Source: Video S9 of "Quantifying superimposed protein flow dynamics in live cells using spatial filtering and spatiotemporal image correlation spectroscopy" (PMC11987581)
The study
The authors filter live-cell fluorescence movies before spatiotemporal image correlation spectroscopy (STICS), which calculates local flow vectors, to try to measure separately flows that overlap in one movie.

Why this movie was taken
It tests one filter and one analysis window. hTERT-immortalised human umbilical vein endothelial cells stably express mRuby3-MYL9, a myosin regulatory light chain reporting nonmuscle myosin II (grey; puncta are filaments, diffuse signal is inactive myosin). Widefield imaging, 15 s per frame, 0.2146 µm per pixel. Arrows are STICS vectors calculated from the heterogeneity map (each pixel normalised to its neighbourhood), with a 32-pixel (about 6.87 µm) region, apparently drawn over the original image. Arrow colour appears to follow arrow length; no key is given. Single panel after a title card. Labels: K, vector map number; F, frames used (five per map); T, time. Scale bar unlabelled, probably 5 µm.

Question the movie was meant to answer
What local myosin motion, in direction and size, does STICS report with this filter and region size?

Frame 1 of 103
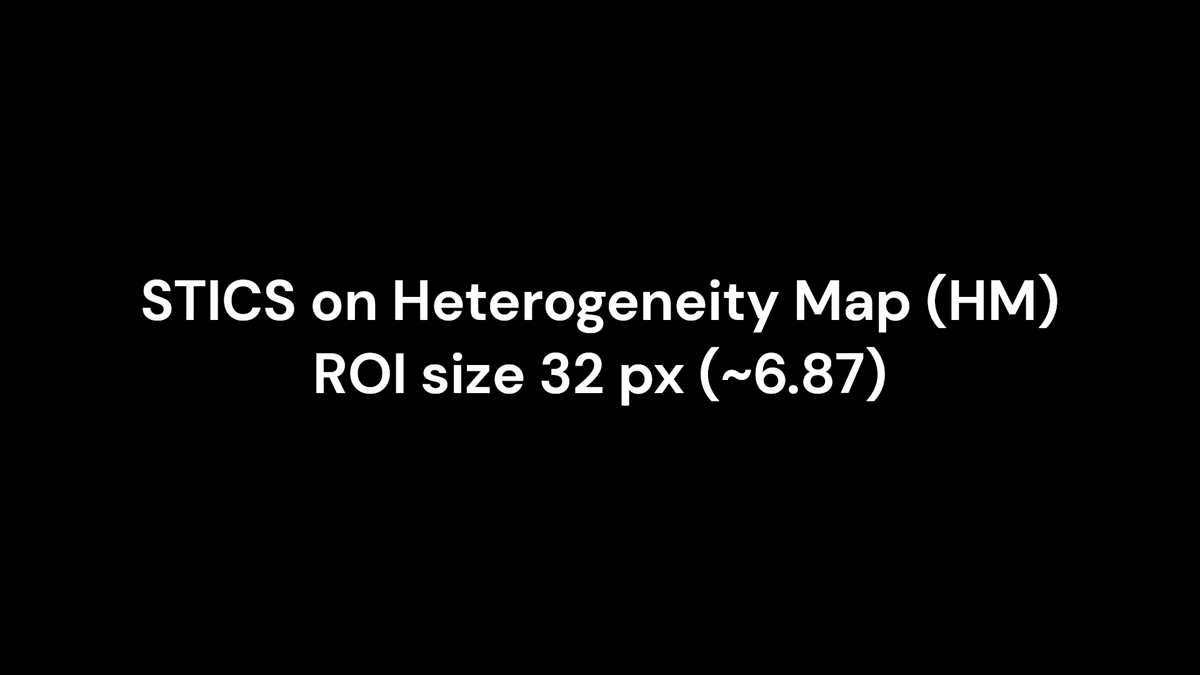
Endothelial cells line blood vessels and use nonmuscle myosin II to pull on actin, generating the tension that shapes the cell and loads its adhesions and junctions. MYL9, tagged here with mRuby3, is the regulatory light chain on the myosin neck. From other work, its phosphorylation by kinases such as ROCK and MLCK helps the folded, inactive molecule open and assemble into bipolar filaments about 0.3 µm long, which crosslink and slide actin. In spreading or migrating cells, filaments commonly form behind the protruding edge and move inward with the actin network, joining arcs and stress fibres, while unassembled myosin diffuses through the cytoplasm.

The experiment asks how fast and in which direction these assemblies travel. Normalising each pixel to its neighbourhood should bring out the puncta against the diffuse pool. Each vector summarises a region about 6.87 µm wide over five frames, roughly a minute, so it reports collective motion of many filaments. Opposing movements inside one region could blend or cancel, and assembly or disassembly could resemble transport.

The cell's state cannot be judged yet: this frame is only the title card naming the filter and region size, with no myosin or vectors shown.

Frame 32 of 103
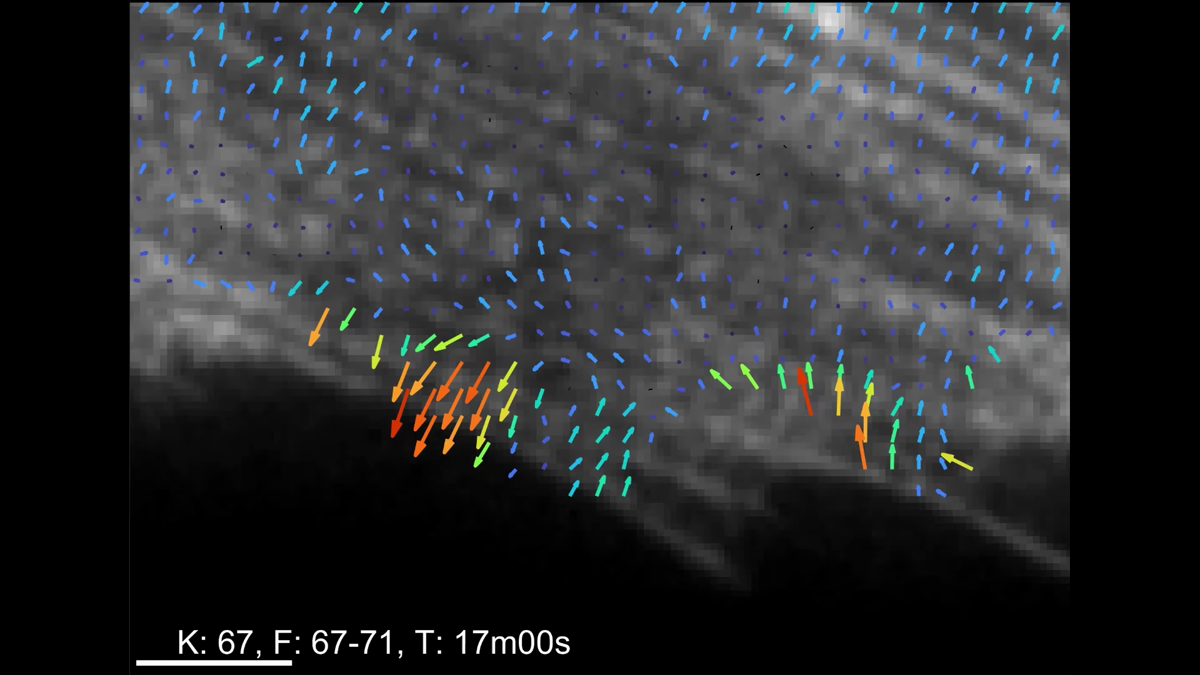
The cell margin does not look uniform at 17 min: neighbouring stretches carry vectors in opposite directions. Along one stretch, long vectors point outward across the edge. The adjacent stretch has shorter vectors pointing into the cell, and farther along another group of long ones also points mostly inward. Inward motion fits retrograde actomyosin flow or edge retraction. The outward patch does not hold up as protrusion: within the minute this map summarises, the myosin texture there slides along the edge and slightly inward, at roughly 0.4 µm per minute, and the outline does not advance.

Deeper in the cell, vectors are short and many point away from the margin. The myosin texture itself shifts inward there at about 0.2 µm per minute, in the central cytoplasm at least as much as over the bundles, so short vectors do not show a network anchored in place. Myosin also forms long parallel bundles, probably stress fibres, and thin strands extend past the edge, perhaps retraction fibres.

The outward patch is narrower than one 6.87 µm region, so its overlapping vectors probably share one poor fit to the steep cell boundary rather than reporting many filaments.

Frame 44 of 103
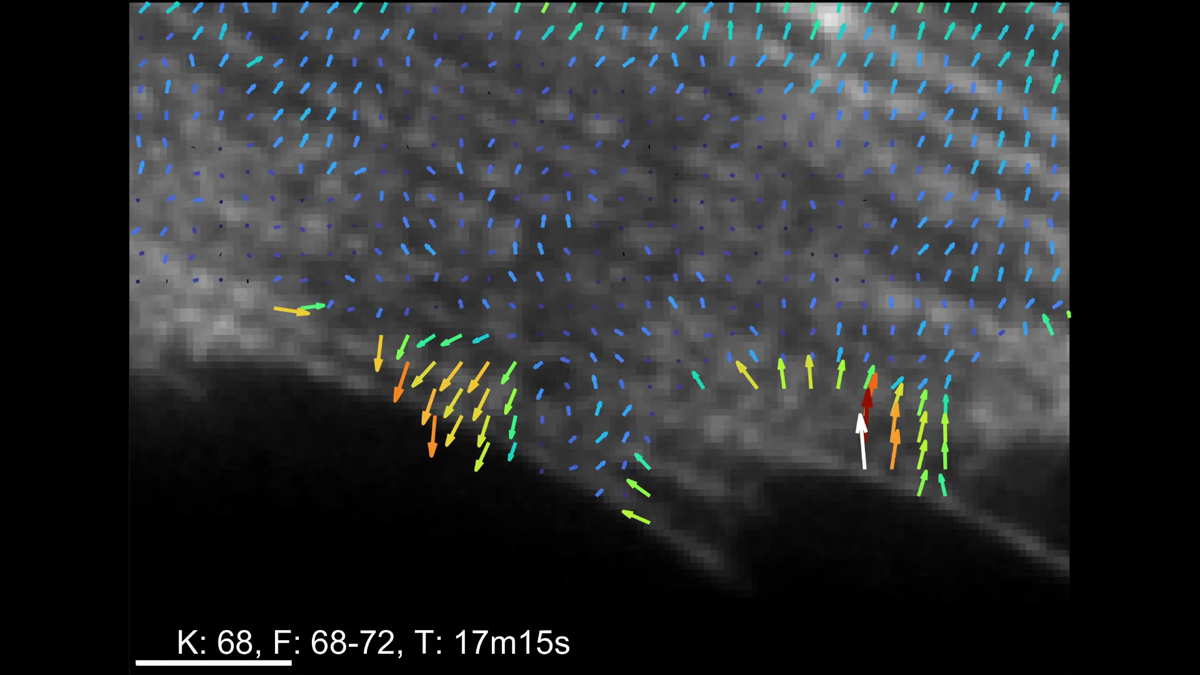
The cell's opposing margin vectors persist, but their balance shifts. The outward patch keeps its direction with mostly shorter vectors, while the inward group farther along strengthens and now contains the longest vector. Between them, the modest inward vectors weaken, and a few now point mainly along the edge. The myosin texture shows no such opposition: in all three stretches it continues to creep inward and along the edge, so these changes are not evidence of a protrusion slowing or a contraction strengthening.

Deeper in, vectors lengthen somewhat over the parallel bundles and point across them, away from the margin. This fits stress fibres or arcs being carried sideways with an inward-moving network. Sliding along a bundle would be harder to detect because its intensity varies little in that direction.

These maps share four of their five frames, so their agreement is not independent evidence of persistence. The abrupt turn of two isolated vectors beside the outward patch, and perhaps the longest vector, may reflect unstable correlation at the cell boundary rather than myosin changing course.

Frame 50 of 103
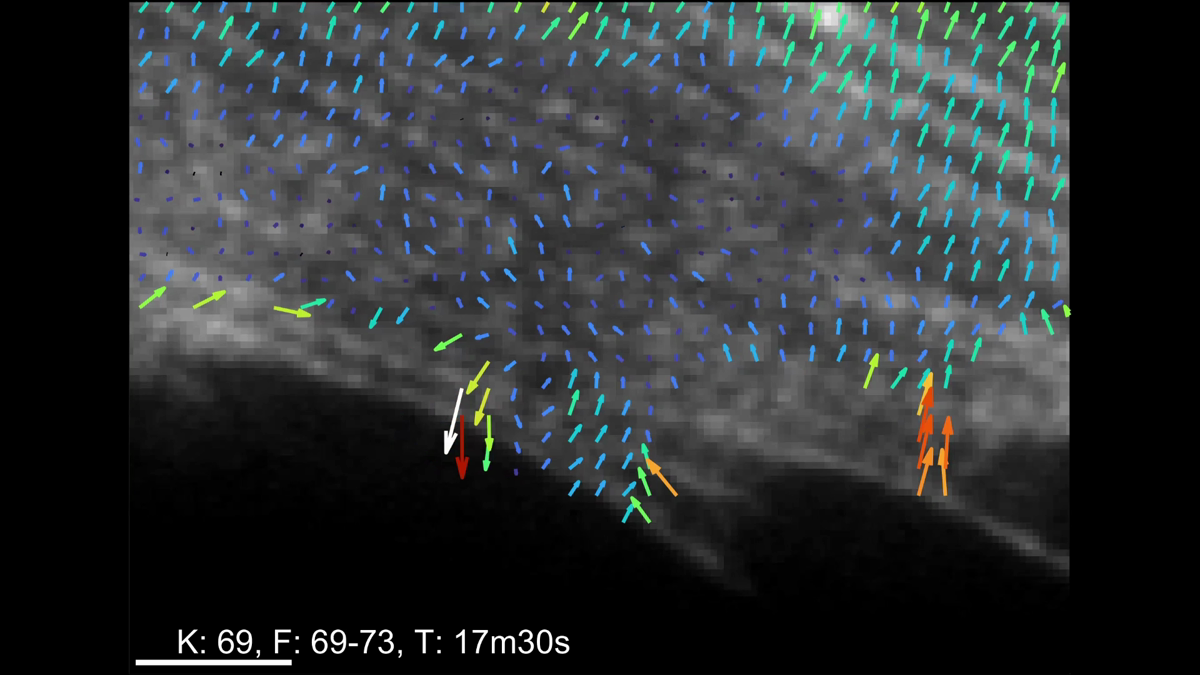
The inward motion of the myosin bundles is reported as faster and over a wider area. Vectors across the parallel bundles are about twice as long as at 17 min, still directed across them and away from the margin. The central cytoplasm keeps short vectors, yet its myosin texture has moved inward by about 0.1 µm since 17 min, as much as the bundles have. The bundles are therefore not moving past a still centre. Contraction could draw in a mechanically linked network, but a shift shared by the whole field could equally be the cell moving bodily or the stage drifting, and no fixed mark separates them.

The margin between the outward and inward patches recovers its inward vectors, so their weakening was brief or within the noise. The outward patch shrinks to a few vectors, two of them now the longest on the map, although the myosin there keeps sliding along the edge and inward.

The previous longest inward vector has vanished, and its surviving neighbours have lengthened. With the outline almost unchanged, such abrupt changes at the edge more likely reflect unstable fits than myosin suddenly stopping or accelerating.

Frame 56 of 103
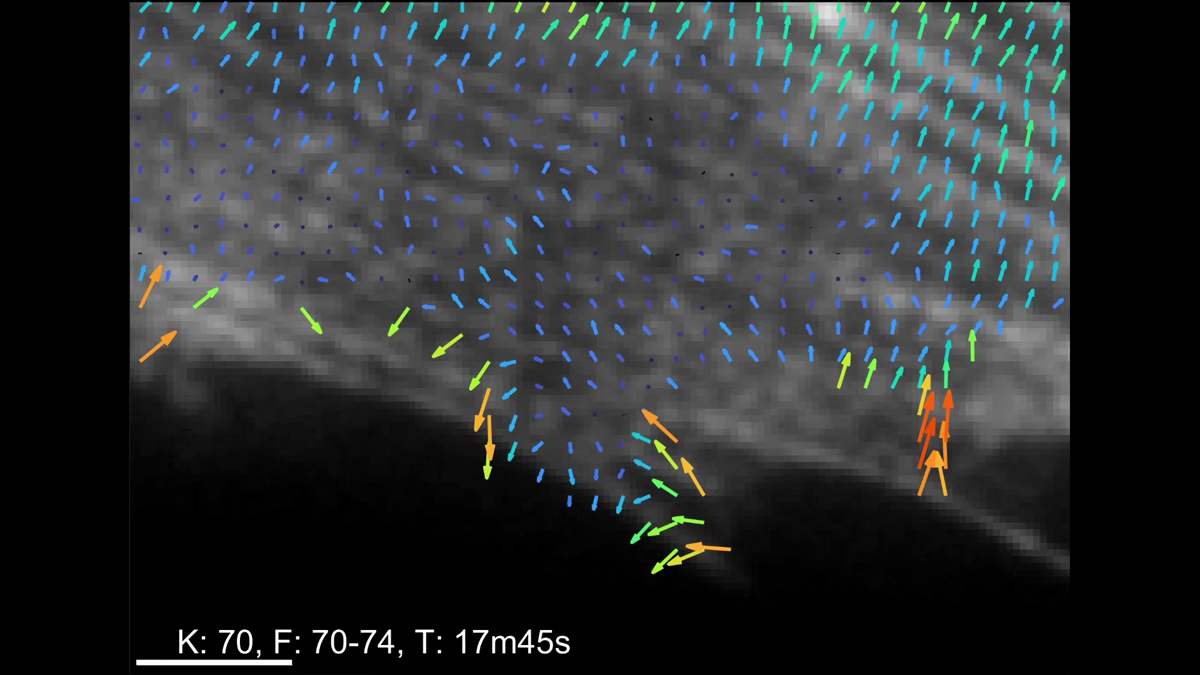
The myosin network keeps moving inward as one field. The vectors still point across the parallel bundles and away from the margin, and although central vectors are short, the central myosin texture has moved inward by about 0.2 µm since 17 min, slightly more than the bundles. Stage drift or bodily movement of the cell remains as likely as contraction. The inward group at the far margin also persists.

Between the two margin patches, the inward vectors disappear, and weak ones now point outward or along the edge. Around the base of the tapered strand, longer vectors run back along it toward the cell body. A retraction fibre returning cortex and myosin to the cell could contribute, but the strand has been displaced little more than the rest of the cell.

The middle stretch of myosin texture does not reverse, so the change of vectors is an unstable fit. The two longest outward vectors have also vanished.

Beyond the myosin-rich margin, a faint myosin-bearing fringe has begun to extend outward, by roughly 0.5 to 1 µm since 17 min. It may be a thin lamella starting to spread, and no vectors cover it.

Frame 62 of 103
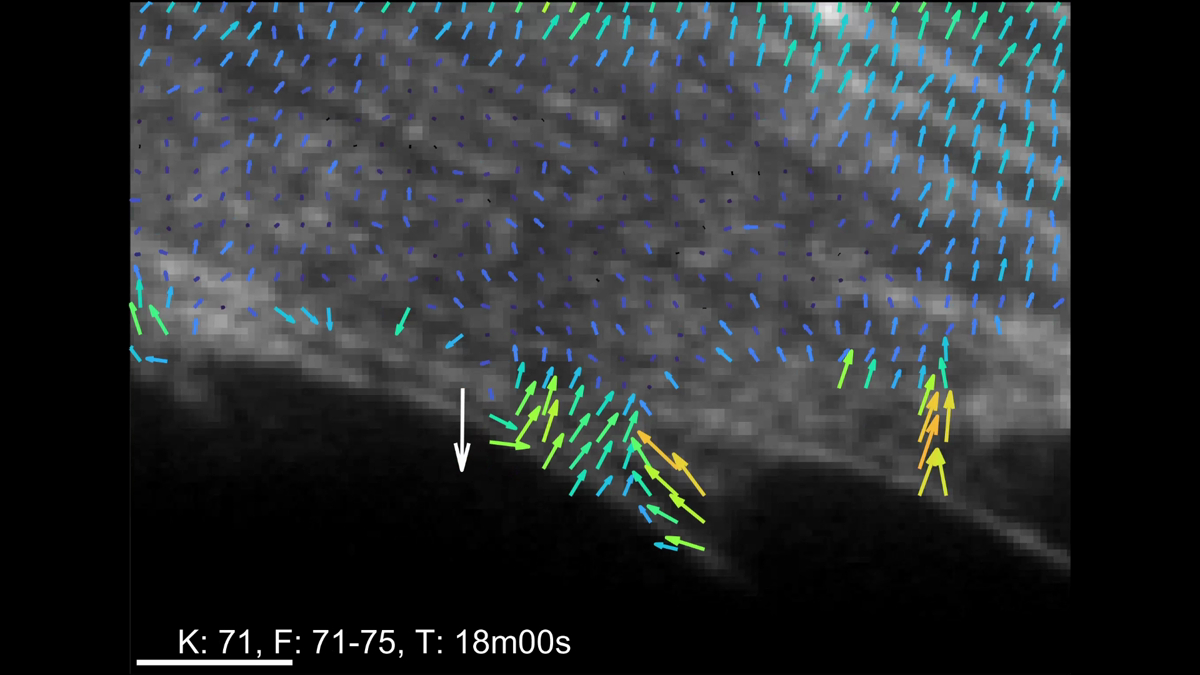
The cell edge between the two margin patches is again reported as carrying myosin inward, now as a broad, coherent group of vectors. This fits contraction drawing the cortex toward the cell body, or retrograde flow of an actomyosin network. The myosin texture there has been moving inward and along the edge throughout, so the loss and return of vectors was a failure of the fit rather than a pulse of retraction. At the tapered strand's base, the vectors turn more inward and along the strand.

The bundle network and far margin group still move inward. This map shares only one of its five frames with the 17 min map, so the persistence is better supported than in adjacent maps. It is shared by the whole field: since 17 min the bundles have moved about 0.2 µm and the central cytoplasm about 0.3 µm, so it does not single out the bundles as contracting.

The outward patch has mostly weakened, leaving one isolated, very long vector among much shorter neighbours. Filaments so close together should move similarly, so this is probably a boundary error. Beyond the myosin-rich margin, where almost no vectors are drawn, the faint fringe has spread roughly 1 µm and is about 40% brighter than at 17 min, so the real outward movement is probably there.

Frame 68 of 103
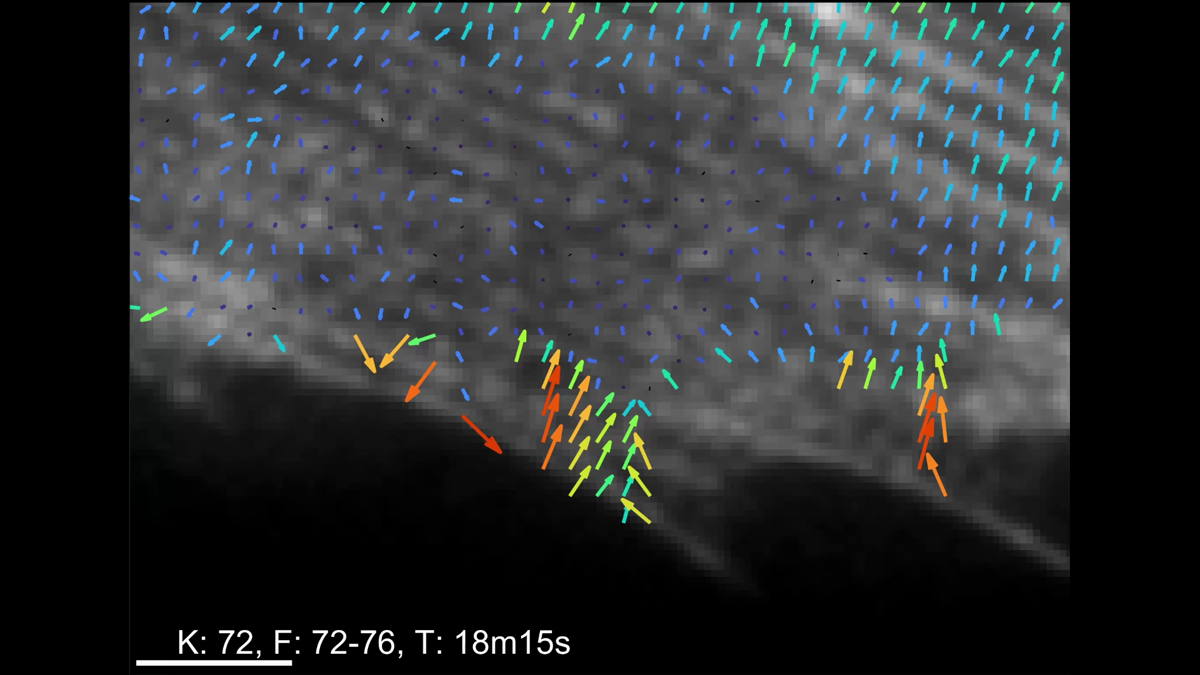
The myosin network is still moving inward, and this map is the first to share no frames with the 17 min map. The motion is therefore sustained rather than a short fluctuation. It is not confined to the bundles, because the central texture has moved as far despite its short vectors, so sustained contraction cannot be told from a bodily shift of the cell or stage drift.

At the margin, the middle and far inward groups also persist. The myosin texture along the edge does something the interior does not: besides moving inward, it slides along the margin, away from the tapered strand, by about 0.4 µm since 17 min. Drift common to the field cannot explain that difference, so the cortex probably flows along the edge relative to the bundles. The far group changes more in arrow colour than in length, so acceleration there is uncertain. Most vectors along the strand's base have disappeared although the strand remains.

The isolated very long outward vector is gone, supporting a fitting error. Several long outward vectors now replace it, but they diverge and the outline barely moves beneath them. Beyond the myosin-rich margin, the faint fringe has nearly doubled in brightness, consistent with a thin lamella spreading.

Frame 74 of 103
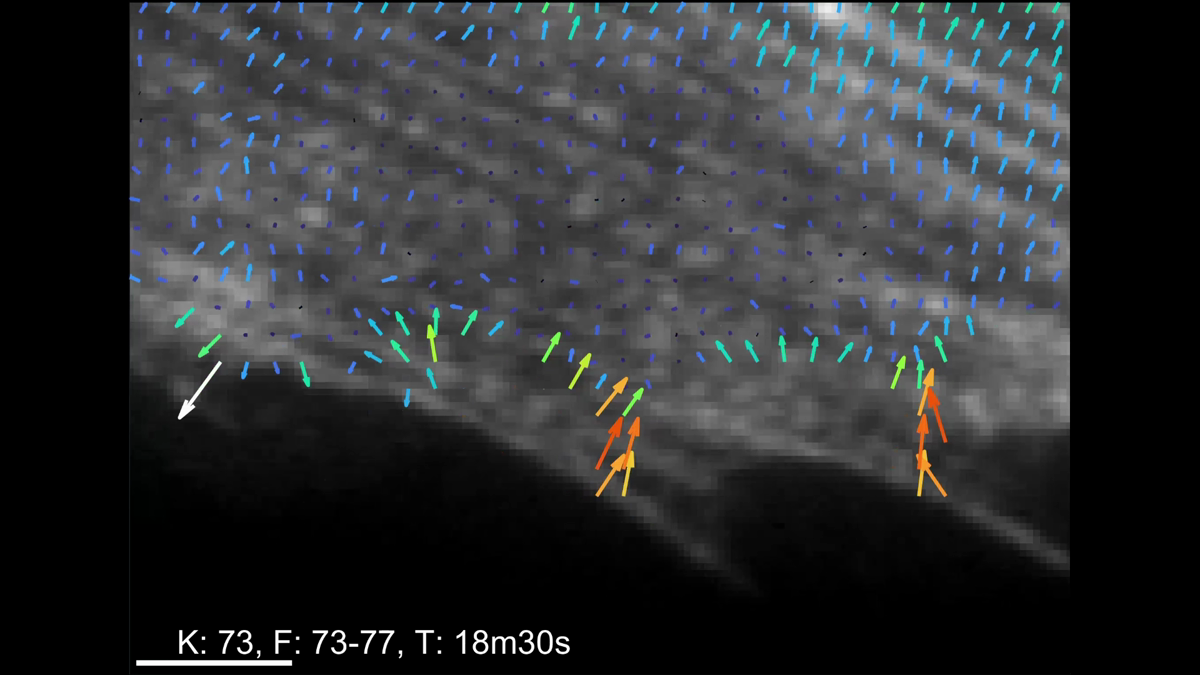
The inward movement of the cell's myosin is beginning to ease. Vectors over the bundles still point sideways, away from the margin, but have shortened gradually since 17 min 30 s, and the shift of the underlying texture slows with them, in the central cytoplasm as well. Because bundles and centre slow together, this could be contraction easing across the cell or a drift dying away.

At the margin, vectors at the former outward patch now point inward in a fan, with only a few short outward ones left. This is not a reversal of the cortex: the myosin there was already moving inward and along the edge, and continues to do so, by about 0.5 µm along the edge since 17 min. The fan is narrower than one analysis region, so it need not mean filaments spreading apart.

The middle inward group narrows toward the tapered strand's base, and the far group persists. One extremely long outward vector beside the myosin-rich margin far outruns its neighbours and is probably another boundary error in length. Its direction may not be wholly spurious, because a spike of myosin and the faint fringe beside it have both grown outward there by roughly 1.5 µm.

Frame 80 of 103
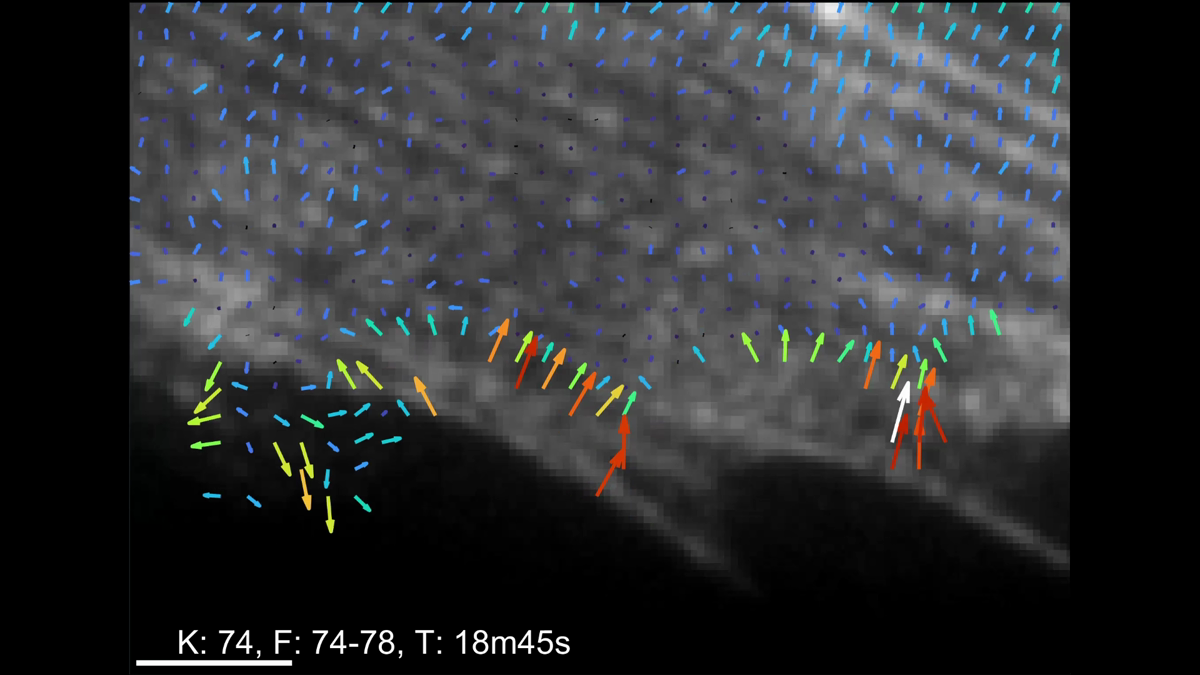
The cell is extending a thin, myosin-poor fringe beyond the myosin-rich margin, and this map is the first to place vectors over it. The vectors fan apart, several of the longer ones pointing outward. Since 17 min the fringe has advanced roughly 1.5 to 2 µm and doubled in brightness, and it now contains myosin puncta, so a lamella or ruffle is probably spreading there and drawing myosin in. Their spread of directions may come from brightening and new puncta as well as transport, and many of these windows also overlap the cell edge, so the lengths are unreliable.

Elsewhere the margin reports inward myosin motion along more of its length. The middle group spreads from the tapered strand's base back toward the former outward patch, and the far group strengthens. The myosin texture there does not speed up, so the longer vectors are not a real acceleration. It continues inward and along the edge.

The bundle network still moves sideways, away from the margin, with shorter vectors than before. The central texture has moved as far since 17 min, so its short vectors do not show a still cytoplasm.

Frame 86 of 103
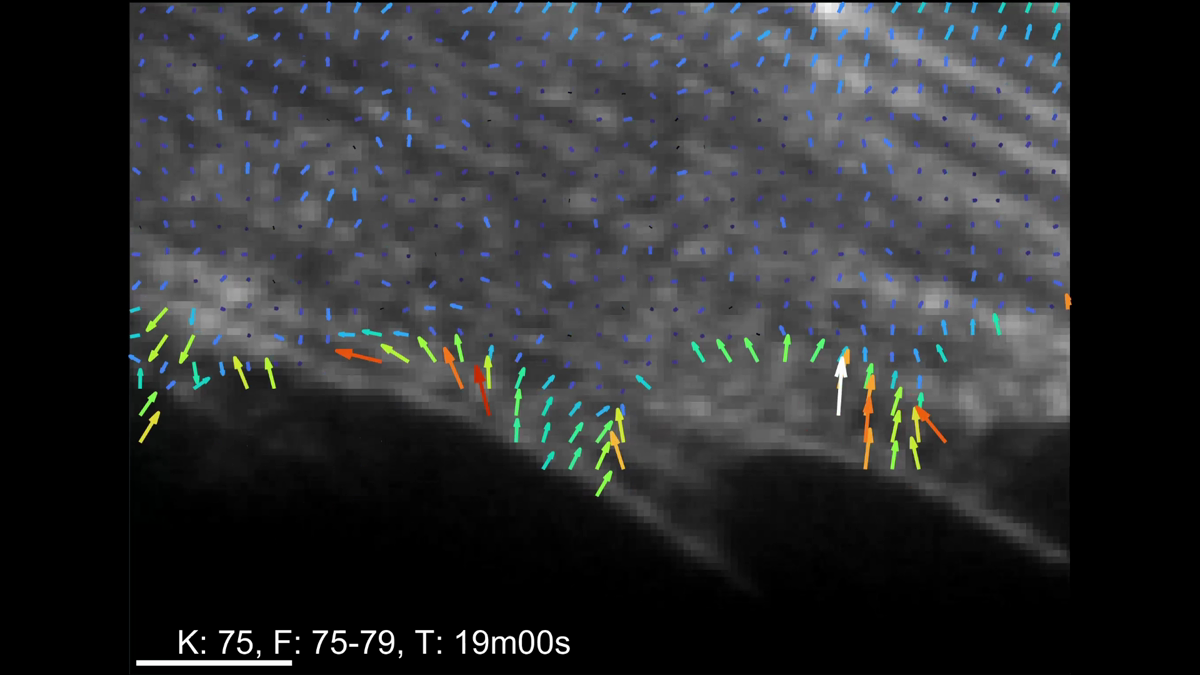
The cell's myosin has nearly stopped moving inward. Vectors shorten across most of the parallel bundles, nearly vanish nearer the margin, and keep a clear direction mainly deeper in. This map shares no frames with the 17 min 30 s map, where the motion was strong, and the underlying texture agrees: its inward shift falls from about 0.2 to 0.1 µm per minute or less, in the central cytoplasm as well as the bundles. By now bundles and centre have moved about 0.35 and 0.5 µm since 17 min. Contraction may be easing or adhesions resisting it more, but slowing shared by the whole field is also what a fading drift would give.

The margin still carries mostly inward vectors. In the middle group they shorten near the tapered strand's base, while beside the former outward patch long ones turn along the edge. That lateral direction matches the myosin texture, which keeps sliding along the margin away from the strand while the interior slows. The far group persists; its very long vector is probably another poor fit.

Vectors over most of the faint fringe have vanished, but the fringe itself is still brightening, so their loss does not argue against a lamella. Beside the myosin-rich margin, neighbouring vectors oppose one another and do not resolve its motion.

